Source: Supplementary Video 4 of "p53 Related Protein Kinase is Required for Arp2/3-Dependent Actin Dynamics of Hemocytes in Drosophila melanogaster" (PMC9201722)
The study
The authors alter the levels or activity of the kinase Prpk, the Arp2/3 complex and small GTPases in hemocytes (fly blood cells), and examine cell shape, the actin cytoskeleton and immune functions.

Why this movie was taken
It is a comparison condition in a set of live recordings of cell-edge activity. One hemocyte from a third-instar larva, cultured on glass for about 75 min, expresses constitutively active Cdc42 (Cdc42V12), a GTPase linked to filopodia, and LifeAct-GFP, both driven by Cg-Gal4. The single greyscale panel shows LifeAct-GFP, which reports actin filaments. Confocal microscope, 100x objective, a single plane; stated interval 8 s for about 12 min. The printed clock runs from 00:00 to 11:40 (min:s). Scale bar 5 µm.

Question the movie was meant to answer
How do the cell edge and its actin protrusions behave over time in a hemocyte with active Cdc42?

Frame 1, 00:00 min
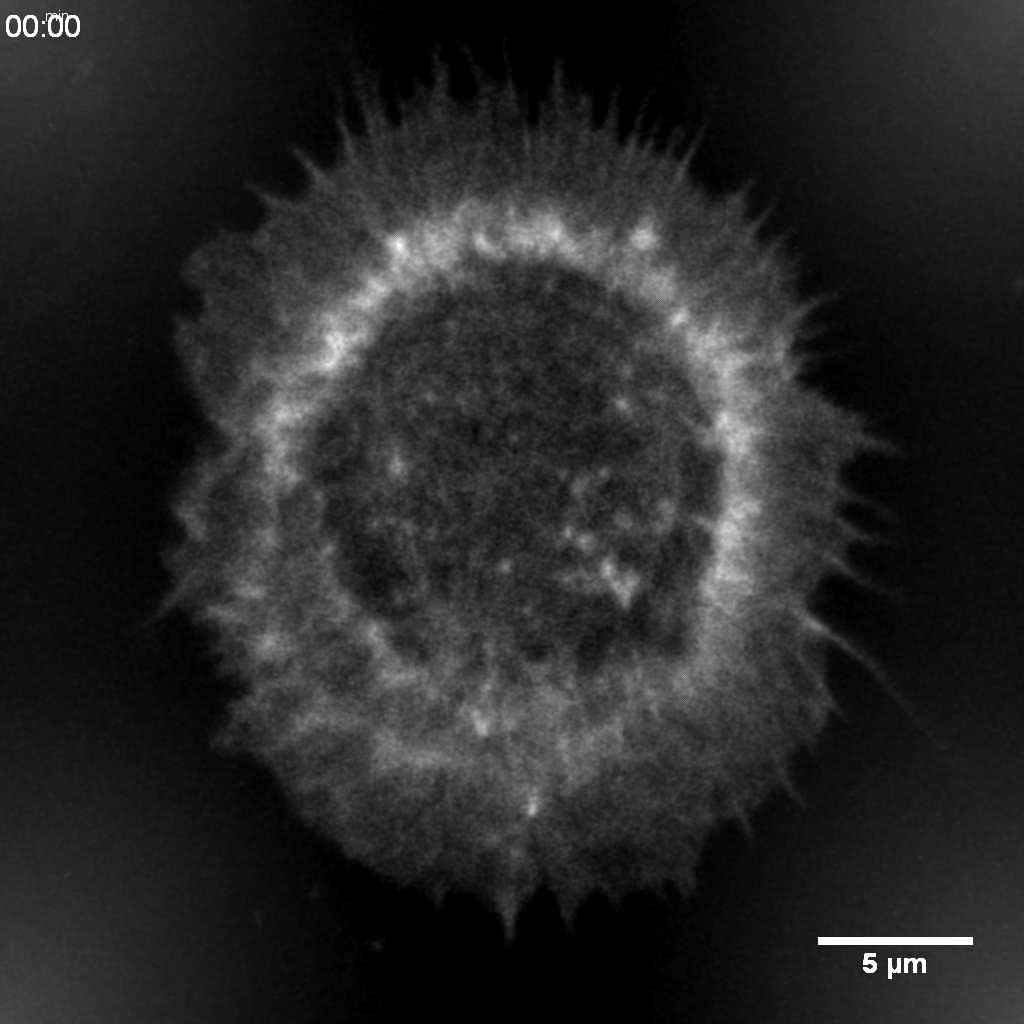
This hemocyte, a macrophage-like blood cell of the fly larva, has spread on the glass into a disc about 22 by 26 µm, and LifeAct-GFP shows where its actin filaments lie. In migrating hemocytes, actin assembly pushes a lamellipodium outward while myosin-assisted retrograde flow carries the network inward (PMC4398973); Rac and Arp2/3 generally build such a branched meshwork. Cdc42 can activate Arp2/3 through WASp and also promotes filopodia, probably with help from formins and Ena. Cdc42V12 stays GTP-bound, so the experiment asks how an edge with this signal locked on behaves.

At the start the cell is fully spread and has no obvious single leading edge. A thin actin sheet surrounds the cell, and many short spikes project from it; several continue inward as radial ribs, which suggests bundles rooted in the meshwork. One filopodium reaches about 6 µm, while parts of the flank opposite it are lobed and carry few spikes. Actin is densest in a ring where the sheet meets the cell body, perhaps where flowing filaments pile up, though greater thickness could contribute. The ring looks diffuse and doubled on one side, but this first image is blended with the end of the recording, so its exact pattern is not reliable. The actin-poor centre probably holds the nucleus and organelles, and its scattered puncta may be endocytic or adhesion-related actin.

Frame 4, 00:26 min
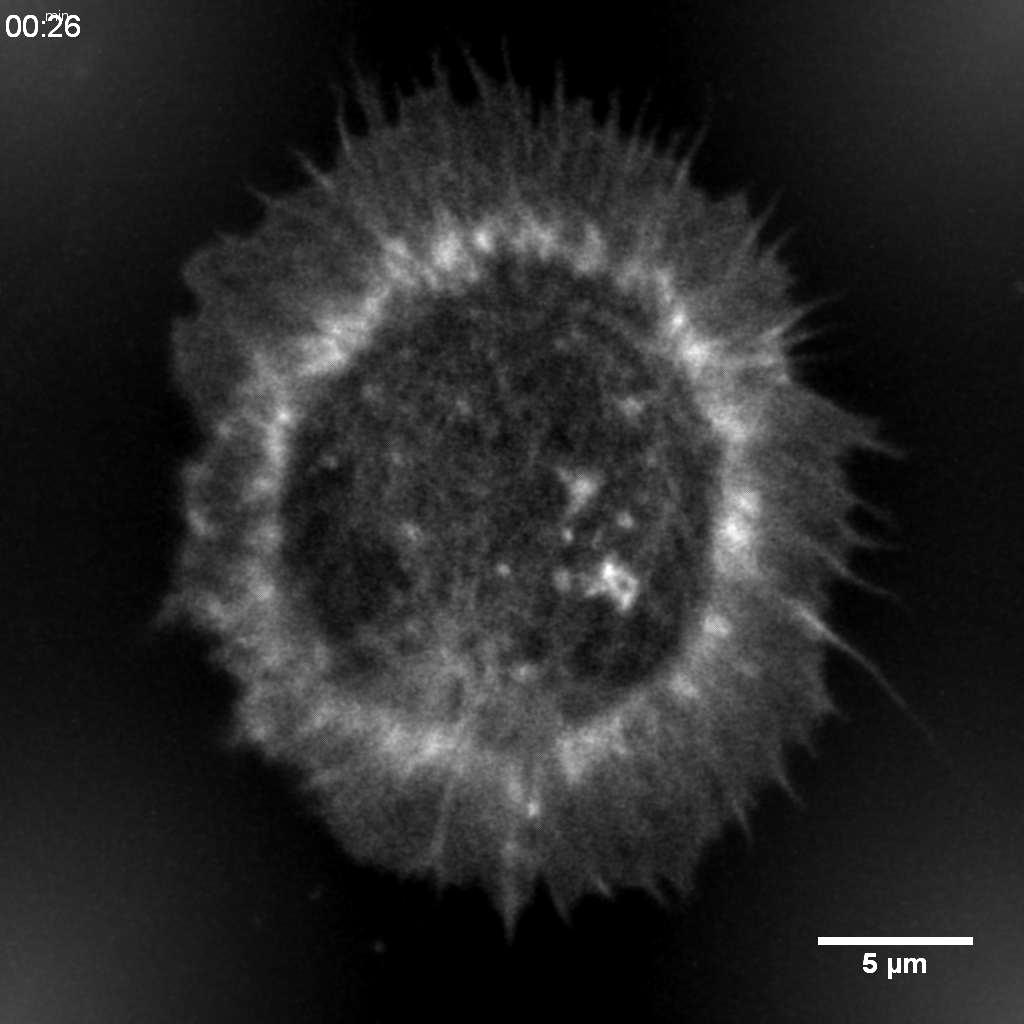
The hemocyte holds its edge almost in place over these 26 s: the margin neither advances nor withdraws appreciably, most spikes keep their positions, and the long filopodium keeps its length and curve. A stable outline does not mean static actin, because assembly at the edge could be balanced by retrograde flow, but individual filaments cannot be followed here.

The ring now reads as one band, narrow along most of the cell but still hazy on the flank away from the spiky margin, where actin strands spread into the centre. Its apparent sharpening and the widening of the centre come mostly in the first step, where the opening image loses its overlay from the end of the recording, so they should not be read as contraction or disassembly.

In the centre, two actin patches stand out, and one encloses a small dark core, perhaps actin around a vesicle or a podosome-like adhesion. LifeAct alone cannot distinguish these. Part of their brightening has the same overlay as its cause, so only their presence and shape are secure.

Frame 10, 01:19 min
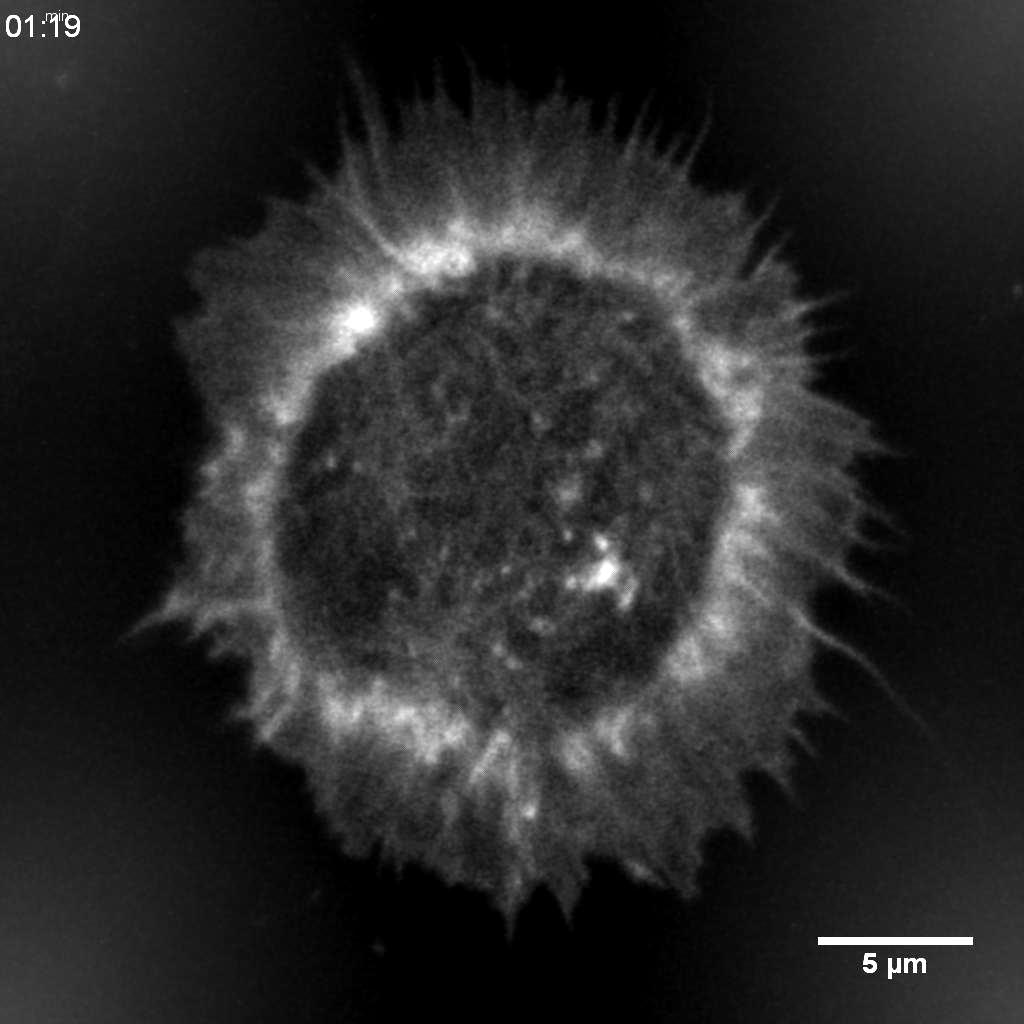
The hemocyte now remodels its edge locally while keeping its overall size. On the flank that had few spikes, a short projection lengthens by roughly 1 µm, and actin strands converge on its base, suggesting that sheet filaments are being gathered into a bundle. Neighbouring margin changes from rounded lobes to points. Elsewhere, ribs behind some spikes now reach the dense ring, while the long filopodium persists with little change. Active Cdc42 could favour such bundling, but this cell alone cannot show that it causes it.

The ring also redistributes: one stretch brightens steadily into a dense focus while the opposite shoulder weakens. Uneven inflow, local contraction or slower disassembly could produce this, though no flow can be tracked directly.

In the centre, one actin patch fades. The other loses its enclosed dark core early, opens into a hook and becomes a compact cluster. Such rapid turnover fits actin on a vesicle, but a remodelling podosome-like adhesion or movement through the focal plane remains possible.

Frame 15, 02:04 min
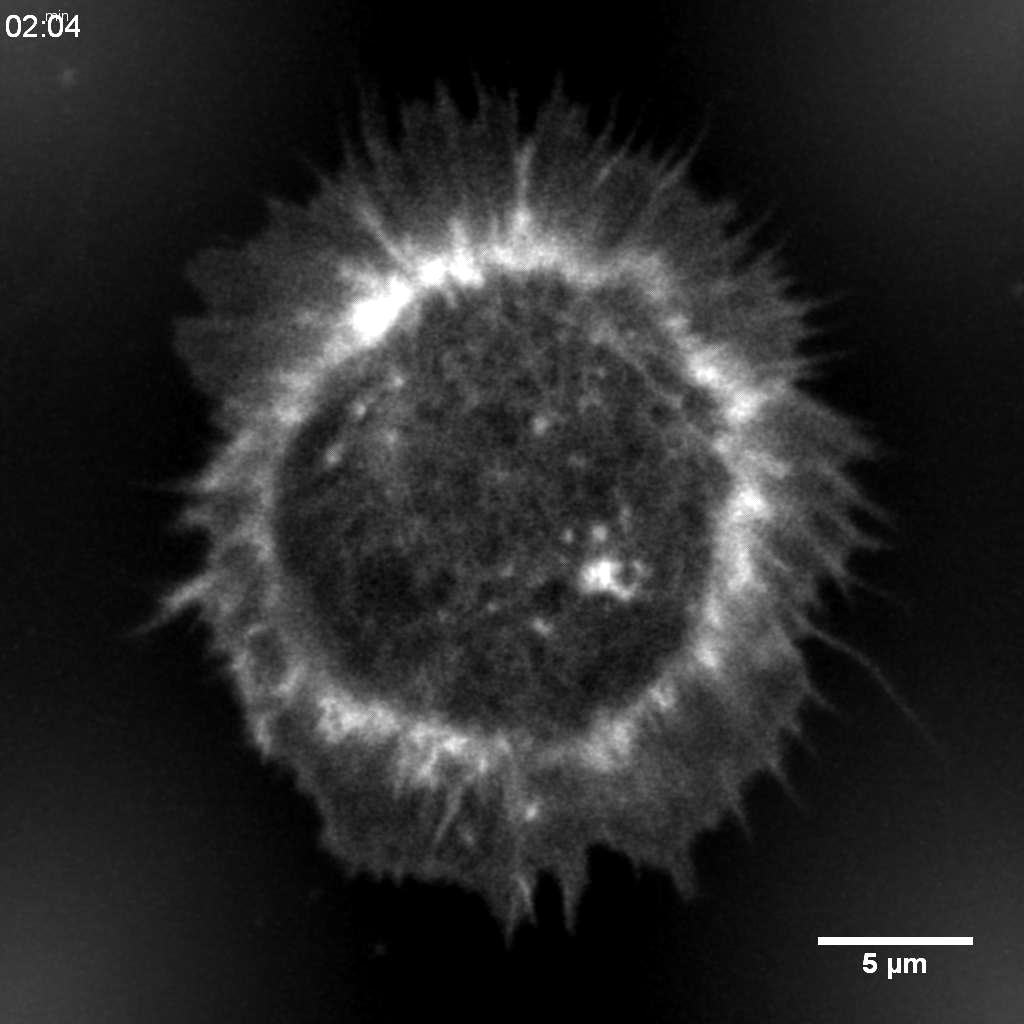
The hemocyte draws in the sheet between spikes on its spiky margin by about 0.7 µm while gathering actin into radial bundles and a brighter ring behind it. The spikes there keep their places and stand out more as the notches between them deepen, so bundles, perhaps adhered ones, outlast the sheet around them. One rib about 3 µm long strengthens steadily, joining the dense ring to the sheet at the base of a notch, without matching edge extension. Bundling or lateral merging of filaments could explain this, although new assembly along the rib is possible. Inflow outpacing assembly could link the retreating sheet to the brighter ring.

The long filopodium persists, and a thin spike becomes visible on the formerly spike-poor flank, where the sheet now contains actin-bordered hollows, perhaps gaps or folds. The opposite shoulder of the ring recovers, so its weakening was temporary, and fine strands become clearer just inside it, possibly contractile arcs, though myosin is unlabelled and a slight focus shift could contribute.

In the centre, the compact cluster extends a hook that closes around a dark core about 1 µm across. This repeated assembly favours actin forming around vesicles, without excluding a remodelling adhesion.

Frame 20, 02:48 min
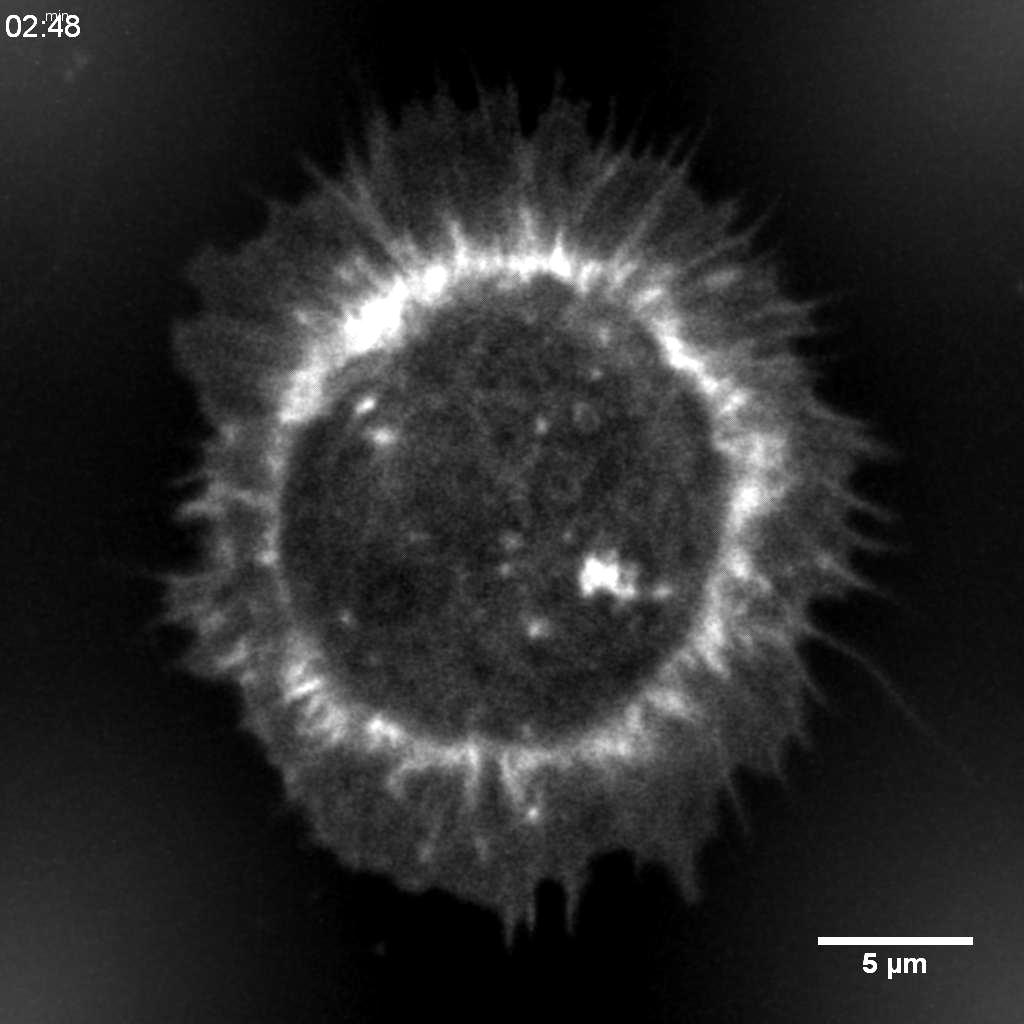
The hemocyte now dismantles some radial bundles while building others, so its ribs turn over within a minute or two even though the cell's size barely changes. The rib that strengthened earlier loses its outer part, leaving a short stub on the ring, while new short ribs appear along the opposite arc. Depolymerisation or unbundling could explain the loss.

On the formerly spike-poor flank, the prominent projection gives way to several short spikes. Beside it, the sheet advances about 1 µm and the actin-bordered hollows disappear, suggesting that branched assembly still fills in around bundles under active Cdc42.

The fine strands inside the ring's shoulder vanish as the ring there narrows and brightens. They may have merged into it by contraction, but the smoother central texture suggests that focus contributes.

In the centre, the actin loop loses its dark core as its cluster compacts and brightens, and two puncta near the ring intensify. The second closure of a core supports transient actin coats on vesicles, though adhesion remodelling remains possible.

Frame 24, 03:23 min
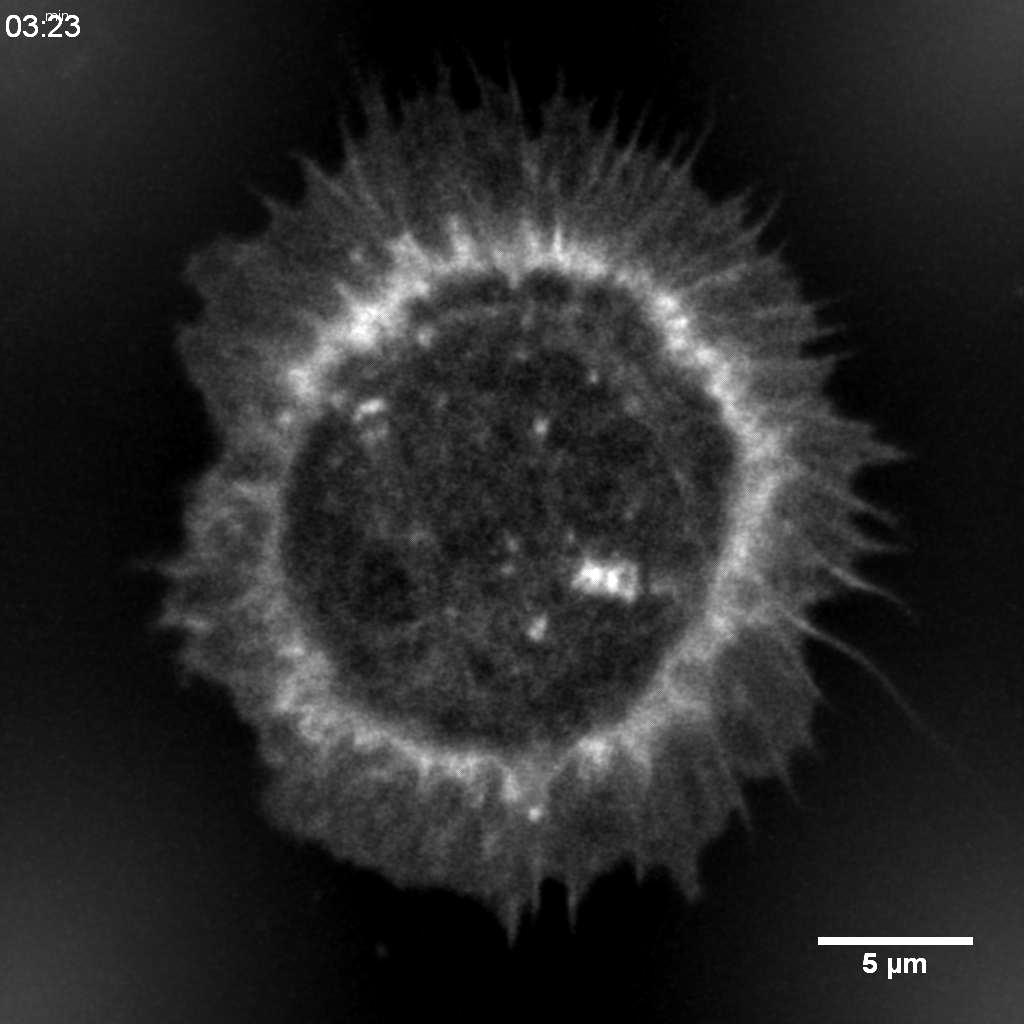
The hemocyte keeps extending its sheet while its rib pattern softens. On the flank next to the formerly spike-poor side, the margin advances gradually by just under 1 µm and stays smooth, with no new spikes leading it. This fits branched assembly, probably by Arp2/3, outpacing retrograde flow there. Elsewhere a spike near the long filopodium lengthens by about 1 µm, so spike growth and sheet growth proceed side by side under active Cdc42.

The dense ring dims and loses its beaded texture around most of its circumference, and several short ribs on it fade. Over the same interval, fine arcs appear just inside the ring and faint central circles disappear. Such coordinated change points partly to a focus shift, making the earlier suggestion that strands merged into the ring by contraction less secure.

In the centre, the compact actin cluster spreads into a row of lobes without enclosing a new core, while one of the paired puncta near the ring fades, so actin assemblies there probably remodel independently.

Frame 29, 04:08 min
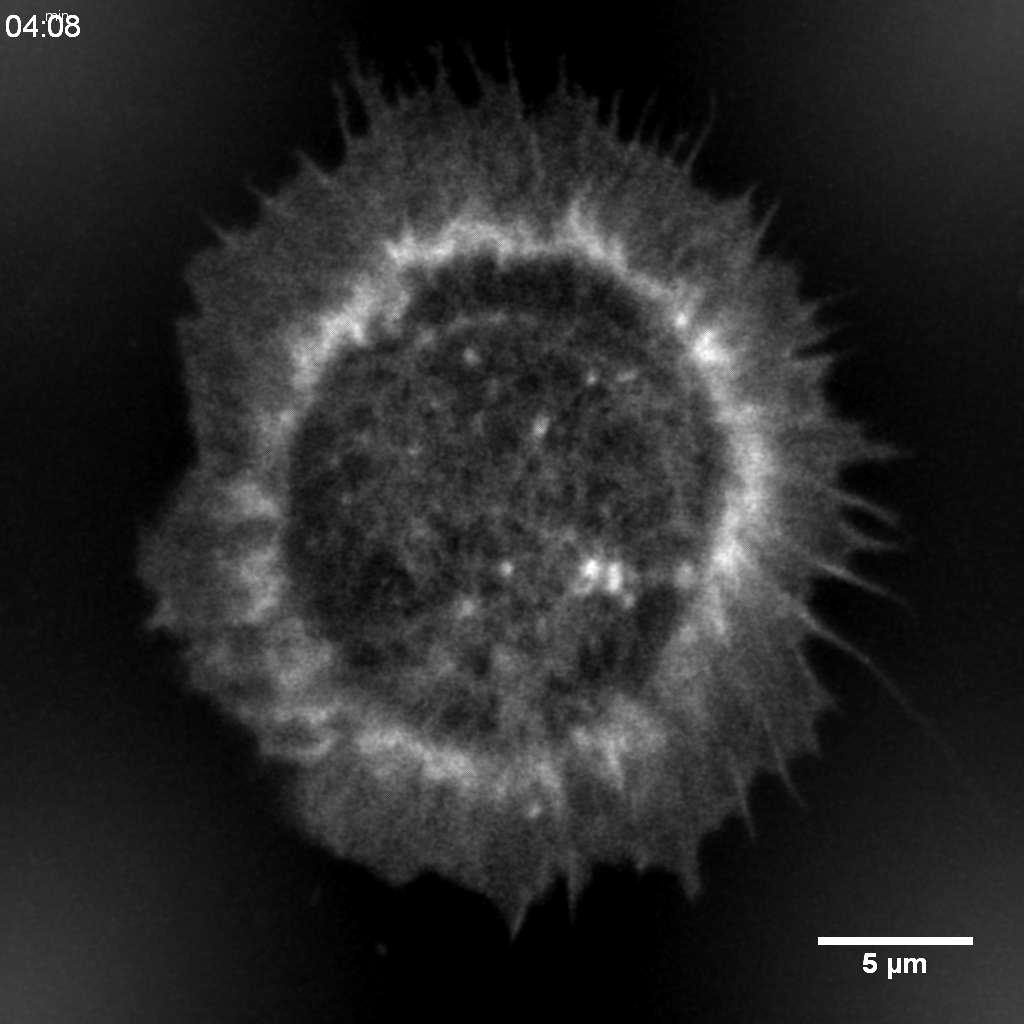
The hemocyte now shifts its sheet growth sideways along the margin: the smooth protrusion beside the formerly spike-poor flank moves onto that flank, filling in around its short spikes. The margin there advances up to about 1.5 µm, mostly after the first 20 s, and becomes a rounded lobe with only a small spike left at its edge, while the margin just behind it pulls back by under 1 µm. Advance on one side with retreat on the other moves the lobe along the edge and leaves overall size almost unchanged. This is the clearest sign yet that sheet growth continues under active Cdc42. Arp2/3 branching between bundles is probable but not shown; in another fly blood cell, the lamellocyte, Cdc42 and Rac2 spread sheets through the formin Frl without Arp2/3 (PMC13395357). The long filopodium persists.

The ring's inner border moves outward near the spiky margin, widening the actin-poor gap to the fine arc, which stays put, so the arc is unlikely to be simply swept into the ring. Ribs fade across much of the sheet and the opposite ring blurs, so a change in focus or cell height probably contributes.

In the centre, the lobed cluster shrinks to a few bright puncta, the paired patch near the ring disappears and a new punctum forms, consistent with independent actin turnover.

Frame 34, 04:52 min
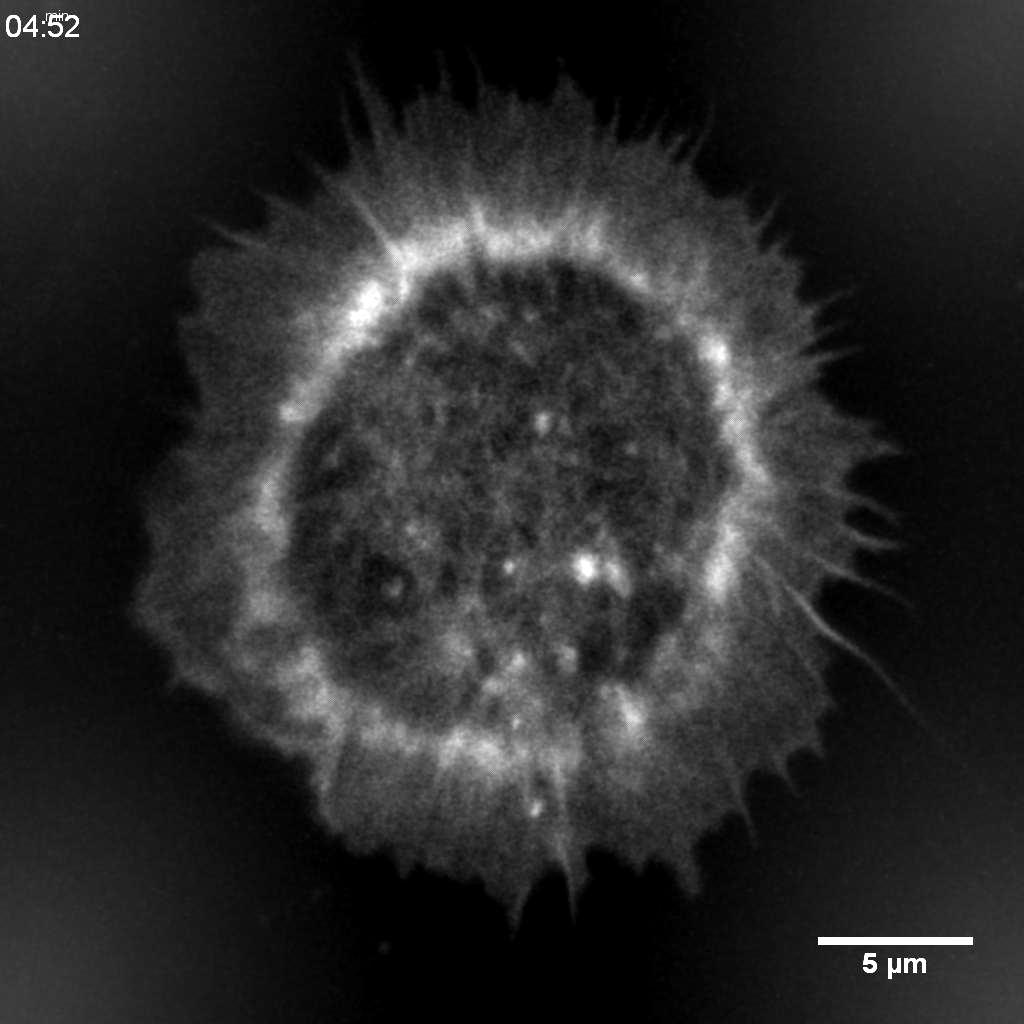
The hemocyte carries its smooth lobe further along the margin and again gathers sheet actin into radial bundles. Ahead of the lobe, the sheet fills the neighbouring notch by about 1 µm, while the margin behind it withdraws by roughly 0.6 µm and a rib appears there. Growth at the front and loss at the rear fit a protrusion that spreads sideways as it dies out behind.

Behind an existing spike, a rib strengthens over about 30 s into a nearly continuous line to the ring, yet the spike tip barely advances. A second rib, about 3 µm long, emerges from the ring on another flank, and the long filopodium's root brightens and extends inward. Bundling of existing filaments explains this better than new tip growth, though a focus change probably sharpens the ribs. The patchy ring behind the lobe becomes more continuous, and the ring opposite the spiky margin starts to move inward, by about half a micrometre, perhaps as inflowing actin compacts.

In the centre, the fine arc breaks into faint puncta, so it was not a lasting cable. The bright pair becomes one focus with a trailing streak, and a small punctum with a dim halo appears elsewhere, possibly actin at a vesicle.

